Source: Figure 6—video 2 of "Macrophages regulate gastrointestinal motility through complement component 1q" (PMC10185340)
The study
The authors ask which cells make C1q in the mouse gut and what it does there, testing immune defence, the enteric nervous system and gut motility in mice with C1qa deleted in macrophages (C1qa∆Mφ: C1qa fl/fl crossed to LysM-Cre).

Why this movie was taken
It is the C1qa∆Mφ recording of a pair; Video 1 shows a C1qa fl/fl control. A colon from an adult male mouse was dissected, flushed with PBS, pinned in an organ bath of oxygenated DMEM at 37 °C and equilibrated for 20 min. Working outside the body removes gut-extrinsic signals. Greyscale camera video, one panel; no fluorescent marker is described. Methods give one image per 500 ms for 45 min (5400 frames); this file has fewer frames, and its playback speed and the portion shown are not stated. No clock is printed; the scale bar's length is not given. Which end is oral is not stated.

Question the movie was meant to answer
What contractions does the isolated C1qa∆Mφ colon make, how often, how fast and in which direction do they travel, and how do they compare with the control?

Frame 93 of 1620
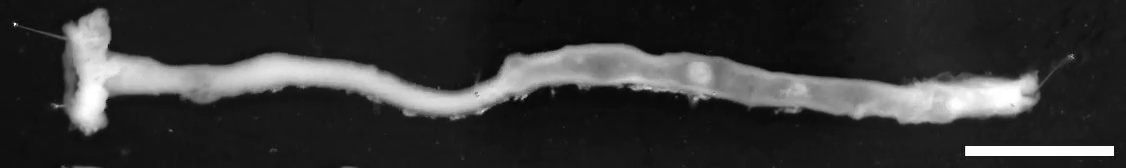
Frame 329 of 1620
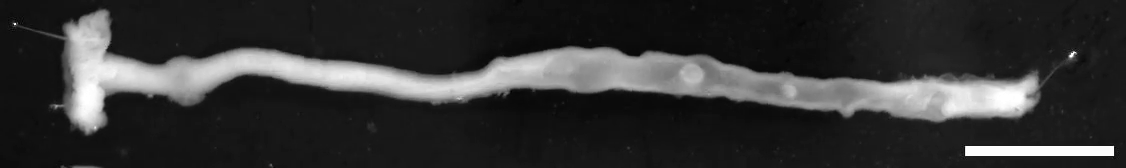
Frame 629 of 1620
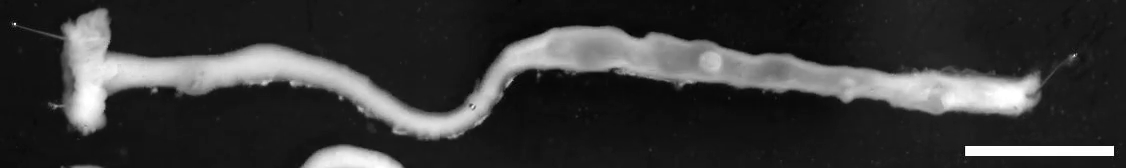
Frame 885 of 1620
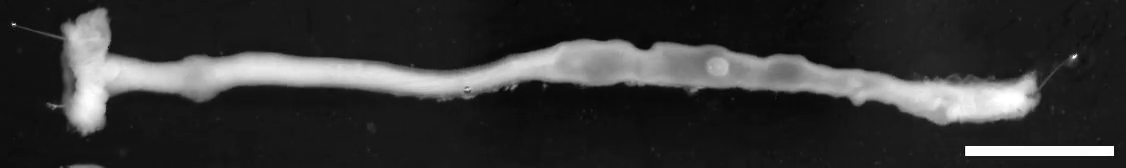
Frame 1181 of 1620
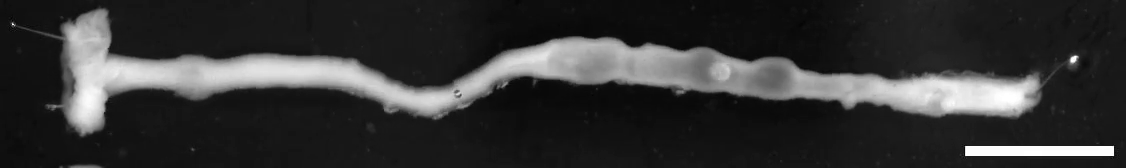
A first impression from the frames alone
Frequent motor complexes: 18 rounds here against 11 in a control file of equal frame number. My notes time 18 rounds at a mean of about 91 frames, and the kymograph shows the same repeated excursions to the last frame. The control file gave about one per 155 frames. If both files cover equal time, this colon fires about 1.7 times as often without any input from outside the gut. Loss of macrophage C1q could do this by changing enteric excitability. Other candidates are luminal load (pellets in the control only), temperature, mouse-to-mouse variation, and LysM-Cre activity in other myeloid cells.

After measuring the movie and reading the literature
Colon without macrophage C1q contracts more often
One mouse colon whose macrophages cannot make the immune protein C1q fired 18 travelling contractions in 45 minutes against 11 in one control colon; the paper already reports and plots this difference, and this movie sits at the top of its group.

The cause cannot be tested on this pair: it is one colon per genotype, with luminal pressure unmeasured. What can be tested is the count and the time base.

The isolated mouse colon makes colonic migrating motor complexes (CMMCs), neurogenic contractions that recur every few minutes. The knockout colon makes 18. A width trace gives 17 evenly spaced peaks at every threshold, and an eighteenth complex is unfinished when the file ends. The control makes 11, less certainly: usable traces give 9 to 13. Of the two extra left-end peaks, one is a lighting change and the other falls within a slow complex. Accepting both would lower the ratio to 1.4.

The files cover equal time. Figure 6G maps these recordings in seconds. The 11 automated control onsets fit its 11 events at 1.643 s per frame, r = 0.9998, and the sequence of intervals matches (permutation p = 0.0004). The knockout map repeats every 150 s, against 151 s in the movie. Single events disagree by up to 40 s, within what reading a small figure would give. Rates are then about 0.40 and 0.23 per minute, 1.7-fold apart.

That gap overstates the group effect. Figure 6H, read by eye, gives means of about 0.33 and 0.25 per minute from six mice each, 1.3-fold, with overlap. This movie matches the highest knockout point. The reader's refutation test is thus met in part: individuals overlap, while the means differ at p<0.05.

Load is an open rival. The control keeps opaque lumps; the knockout is wider, 39 against 33 pixels in the right half. Stretch and contents strongly set CMMC rate. Pellets alone would speed the control, so the direction needs distension of the knockout. Within the knockout, width did not predict the interval. The checklist gives N/A for blinding and randomisation. Circulating C1q is lost too, so a local gut action is inferred; the supplements add neuronal receptor expression and altered macrophage states, not motility.

The authors state the result outright: increased number, frequency and velocity of CMMCs, citing these videos. Faster transit and bead expulsion agree with it. My searches found no other paper on C1q and CMMCs.

The only leftover is regularity: interval variation of 7-9% in the knockout and 26% in the control. With one colon each this is a weak lead; the test is interval variation across all 12 colons at matched pressure.

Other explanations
1) Luminal load or distension (plausible contributor to this pair, about 40%). For: the control holds opaque lumps, the knockout's right half looks translucent and wide; measured width is 39-40 px in the knockout and 33 px in the control (right half), 32 and 29 px (left half), with scale bars of equal pixel length. Distension raises rate: 0 to about 0.49/min as outflow pressure rises (PMC7040375); 0.18/min empty, 0.43/min empty under tension, 1.9/min with pellets (PMC4021129). Against: pellets alone should favour the control; within the knockout, width between events does not significantly predict the interval (Spearman -0.23, p=0.39, n=16). Width depends on a grey threshold and the scale bars' lengths in mm are not stated; pressure was not measured.
2) Mouse-to-mouse variation and choice of representative (contributes to the size, about 80%). For: the movie matches the top knockout point; group ratio 1.3, not 1.7. Against as the whole account: group p<0.05.
3) Different time compression: not supported; control aligned event by event, knockout by period.
4) Counting error: cannot reverse the pair on the usable traces. Control counts are less certain; the ratio is 1.4 if 13 is accepted. The control right-half trace reaches 18 at its loosest setting and is unusable because lumps move through it.
5) Temperature or flow: not testable; 37 °C stated.
6) LysM-Cre activity outside gut macrophages or loss of circulating C1q: about 20%; a local source is not proved.

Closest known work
Nearest: PMC10185340 (source; passages opened). Same finding, same movies, with replicates. What is left as new: only the per-movie intervals and the recovered time base, which are bookkeeping.
PMC4021129 (passages opened): CMMC rate in mouse colon depends on contents and stretch; same motor pattern, no C1q.
PMC7040375 (passages opened): rate rises with outflow pressure; same pattern, no C1q.
PMC10585175 (passages opened): macrophage-depleted rat colon; wider resting diameter, smaller contractions, larger frequency rise under nNOS block. Shared theme; species, manipulation and outcome differ. Its wider gut without macrophages is worth noting beside the wider knockout colon here.
PMC3796268 (abstract opening only): NO blockade raises CMMC frequency.
Three searches returned no other paper on C1q and CMMCs.

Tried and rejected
Different time compression: not supported after aligning automated onsets to Fig 6G. Peaks at 1378 (knockout) and 1540 (control): lighting changes. Control peak at 523: judged part of the complex begun at 478. Control proximal-width and right-half traces: unsuitable, since slow shape changes and moving lumps add or hide peaks (8-12 and 11-18). Knockout width as a predictor of interval: no significant relation. Rank and Levene tests across intervals (p=0.00003 and 0.005) are not evidence on genotype, as each colon is one replicate. Velocity was not measured. My first draft said counts never gave a ratio below about 1.4 for any trace; that was too strong and is withdrawn.

